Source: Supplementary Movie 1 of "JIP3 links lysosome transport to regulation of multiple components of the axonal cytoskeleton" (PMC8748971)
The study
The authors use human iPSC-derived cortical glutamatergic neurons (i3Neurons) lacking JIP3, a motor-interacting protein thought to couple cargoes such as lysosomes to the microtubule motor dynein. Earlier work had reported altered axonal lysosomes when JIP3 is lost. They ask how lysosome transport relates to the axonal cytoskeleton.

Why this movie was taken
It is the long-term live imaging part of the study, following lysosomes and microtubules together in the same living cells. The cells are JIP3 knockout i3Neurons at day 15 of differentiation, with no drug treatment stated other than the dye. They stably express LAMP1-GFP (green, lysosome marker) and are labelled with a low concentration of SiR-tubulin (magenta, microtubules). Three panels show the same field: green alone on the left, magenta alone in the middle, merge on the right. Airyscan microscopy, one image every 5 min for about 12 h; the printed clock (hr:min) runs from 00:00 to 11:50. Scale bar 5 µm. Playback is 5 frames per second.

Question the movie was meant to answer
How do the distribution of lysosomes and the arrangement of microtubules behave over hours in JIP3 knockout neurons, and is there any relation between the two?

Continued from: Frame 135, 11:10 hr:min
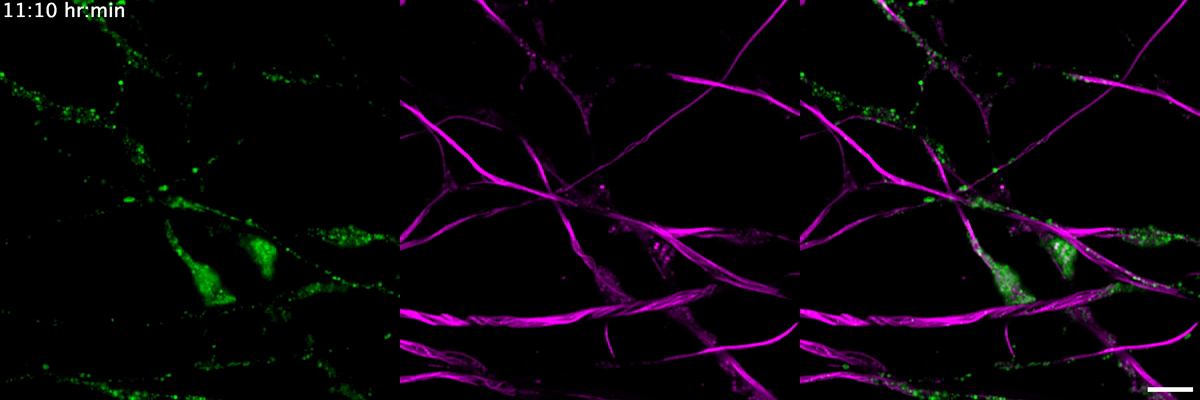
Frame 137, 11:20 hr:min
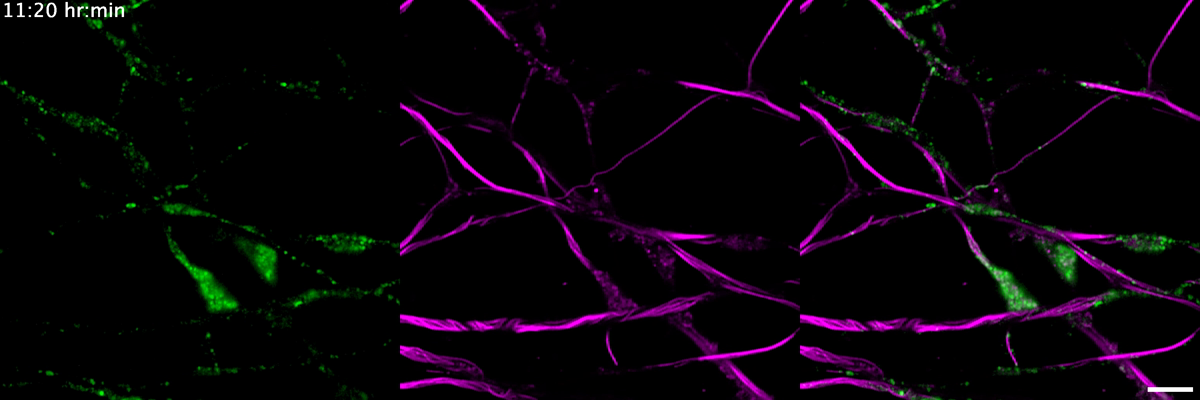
The neurons keep their largest lysosome stores while the thin neurites around them rebuild or shift their microtubules within minutes. The lower store stays densely packed, with a loose tubulin mesh inside. In its neighbour, the bright tubulin spots give way to short strands at 11:15 and a diffuse web by 11:20, without LAMP1 clearance. That change favours microtubules over dye held in organelles, and shows packing can outlast a particular microtubule arrangement.

The thin upper-right strand loses tubulin toward the crossing at 11:15 while LAMP1 puncta still mark its path, then reaches the crossing again by 11:20. It now bends sharply near the crossing and runs briefly alongside the bundle it previously crossed, so the neurite has probably slackened and partly zippered onto that bundle. LAMP1 organelles line the bend, but whether they contribute is unclear. At the crossing, LAMP1 thins into a row, then repacks into an oval without an obvious new coil.

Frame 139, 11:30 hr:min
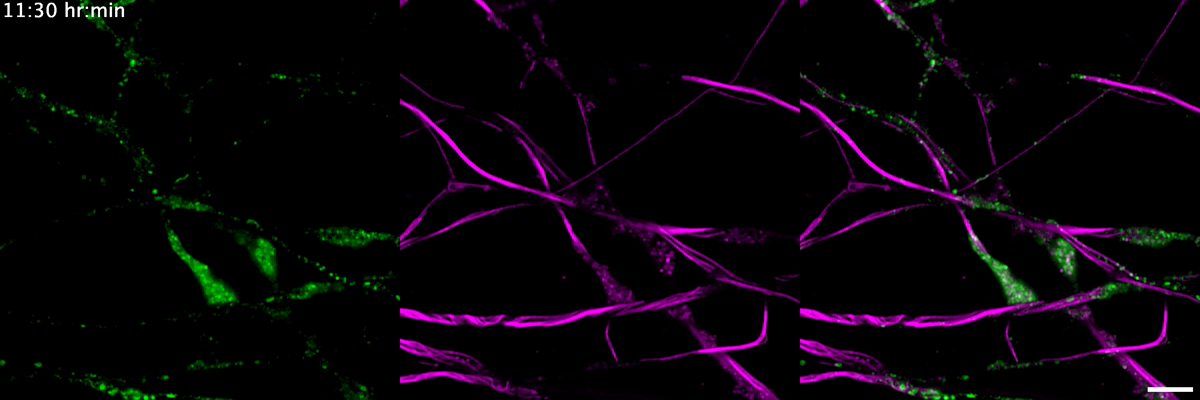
The neurons keep their main lysosome stores packed while microtubules bend, coil and straighten where few lysosomes are visible. The thick lower-left bundle stays buckled into tight, shifting waves with only scattered LAMP1 puncta, and beside the lower bundle a smooth tubulin arc folds to nearly a right angle by 11:30, frayed at its corner. At the left bend, the web sharpens into a small loop with a short strand, again almost without LAMP1. Motor forces or compression probably bend these bundles; local packing seems unnecessary, though axons with weak reporter expression could hide lysosomes.

On the left branch leading to the crossing, two splayed tubulin ends smooth into one strand as a bright LAMP1 cluster disappears from it, a small match between clearance and tightening.

The thin upper-right strand loses tubulin at 11:25, with LAMP1 puncta along and beyond its end, then runs straight to the crossing by 11:30. The zippering I suggested at 11:20 was therefore brief at most.

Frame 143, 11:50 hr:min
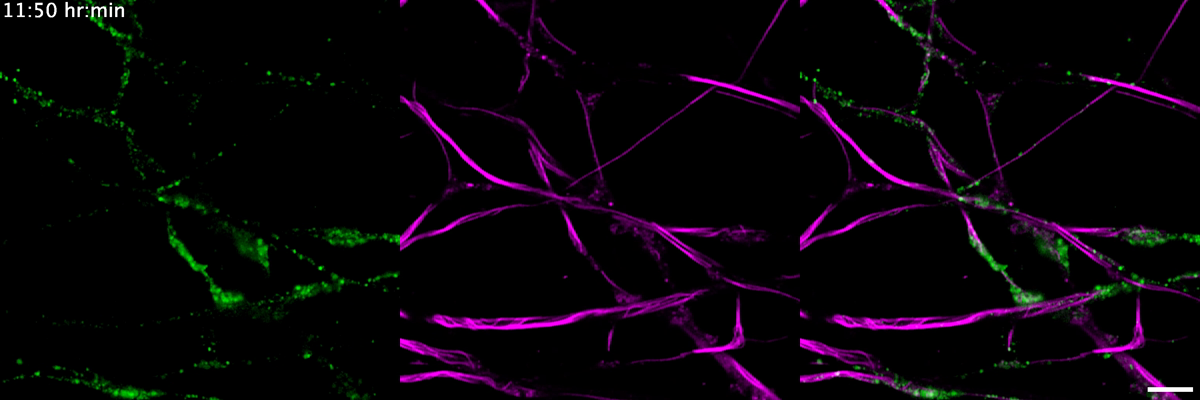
The neurons end the recording by partly unpacking their largest lysosome store. Beside the lower bundle, the LAMP1 swelling narrows by 11:45 and by 11:50 splits into a thin train and a smaller cluster, joined by a fine tubulin strand where the loose mesh had been. Emptying and tightening again coincide too closely to order. The neighbouring store also dims in both signals, so a focus shift may contribute.

Elsewhere microtubules change without large stores. The left bend's loop gives way to patchy tubulin by 11:35, and the branch above the crossing frays into separate strands with only scattered LAMP1 puncta. The buckled lower-left bundle relaxes into more parallel strands, but its outer end disappears at 11:50, through breakage, retraction or defocus.

Over 12 hours, these JIP3-deficient axons show reversible local coupling of lysosome packing and microtubule disorder, but neither strictly requires the other. Without control neurons, the movie cannot attribute this to JIP3 loss.

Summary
In axons, parallel microtubules carry LAMP1 organelles outward on kinesins and back on dynein, to which JIP3 is thought to couple them. These knockout neurons begin with lysosomes packed in swellings on thin neurites. The upper swellings lose about two thirds of their LAMP1 by 04:05 and most of it by 05:00, leaving tubulin tangles, while new stores form elsewhere. From about 01:50 to 02:35, lysosomes collect on a previously sparse bundle as its microtubules splay. A store below the crossing packs, stretches and repacks, then shifts about 8 µm between 06:05 and 06:15; its old track tightens while the new site opens into a mesh. The upper-left neurite holds a large swelling from about 04:50 and a distinct coil by 07:00, and both unwind by 08:00. Another store builds from about 07:15 to 10:45. Lysosomes probably pass between two neighbouring stores around 09:40 and partly back by 10:55. The largest store partly unpacks at 11:50. Accumulations are therefore long-lived but mobile and reversible, as are loops and meshes.

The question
The movie answers this partly. Lysosomes and microtubules both rearrange over hours, and at several sites packing and disorder rise and fall together: below the crossing (02:50–06:15), in the upper-left swelling (04:50–08:00), and in the right-hand neurite (07:00–09:30). The link is local and loose. Packed stores can lack visible loops (07:45, 09:40), emptied swellings keep tangles (04:05), a lysosome-poor bundle fragments (02:55–03:35), and the left bend loops with little LAMP1 (09:00–09:40), although weak reporter expression could hide lysosomes there. Lysosomes came first at some sites (01:50, 06:10), bending first at another (08:25), so no single order holds at 5-minute sampling. The movie shows association, not causation, and without control neurons cannot attribute it to JIP3 loss.

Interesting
A whole lysosome store relocates with its microtubule mesh in about 10 minutes (06:05–06:15). Axons may move swellings as units, by actomyosin contraction or sliding microtubules. I am confident of the relocation, but not of the mechanism. Photoconverting the store, marking the membrane, and inhibiting myosin II or dynein would test it.

A long thin neurite repeatedly loses and regains 5–20 µm of tubulin within about 5 minutes (07:20–07:25, 09:35–09:40, 11:25–11:30). From 05:00 on, its LAMP1 puncta are as numerous, bright and sharp when tubulin is missing as when it is present, so focus is an unlikely main cause; sparse tracks probably depolymerise and regrow, well within reported EB3 comet speeds of about 12 µm per minute in human axons (PMC11699562). Confidence is moderate. Fast imaging with EB3 comets would decide, and would show whether organelles stall while the track is missing.

Thick bundles change from tight and parallel at 00:00 to splayed or fragmented strands by 03:35, yet the lower bundle is continuous again by 06:45. This argues against purely progressive degeneration and suggests reversible remodelling, perhaps from altered motor forces, light or dye, since SiR-tubulin is docetaxel-based (PMC5762308). I am confident of the change and recovery, not of the cause. Controls and JIP3-rescued neurons, imaged with tagged tubulin and lower light, would separate these.

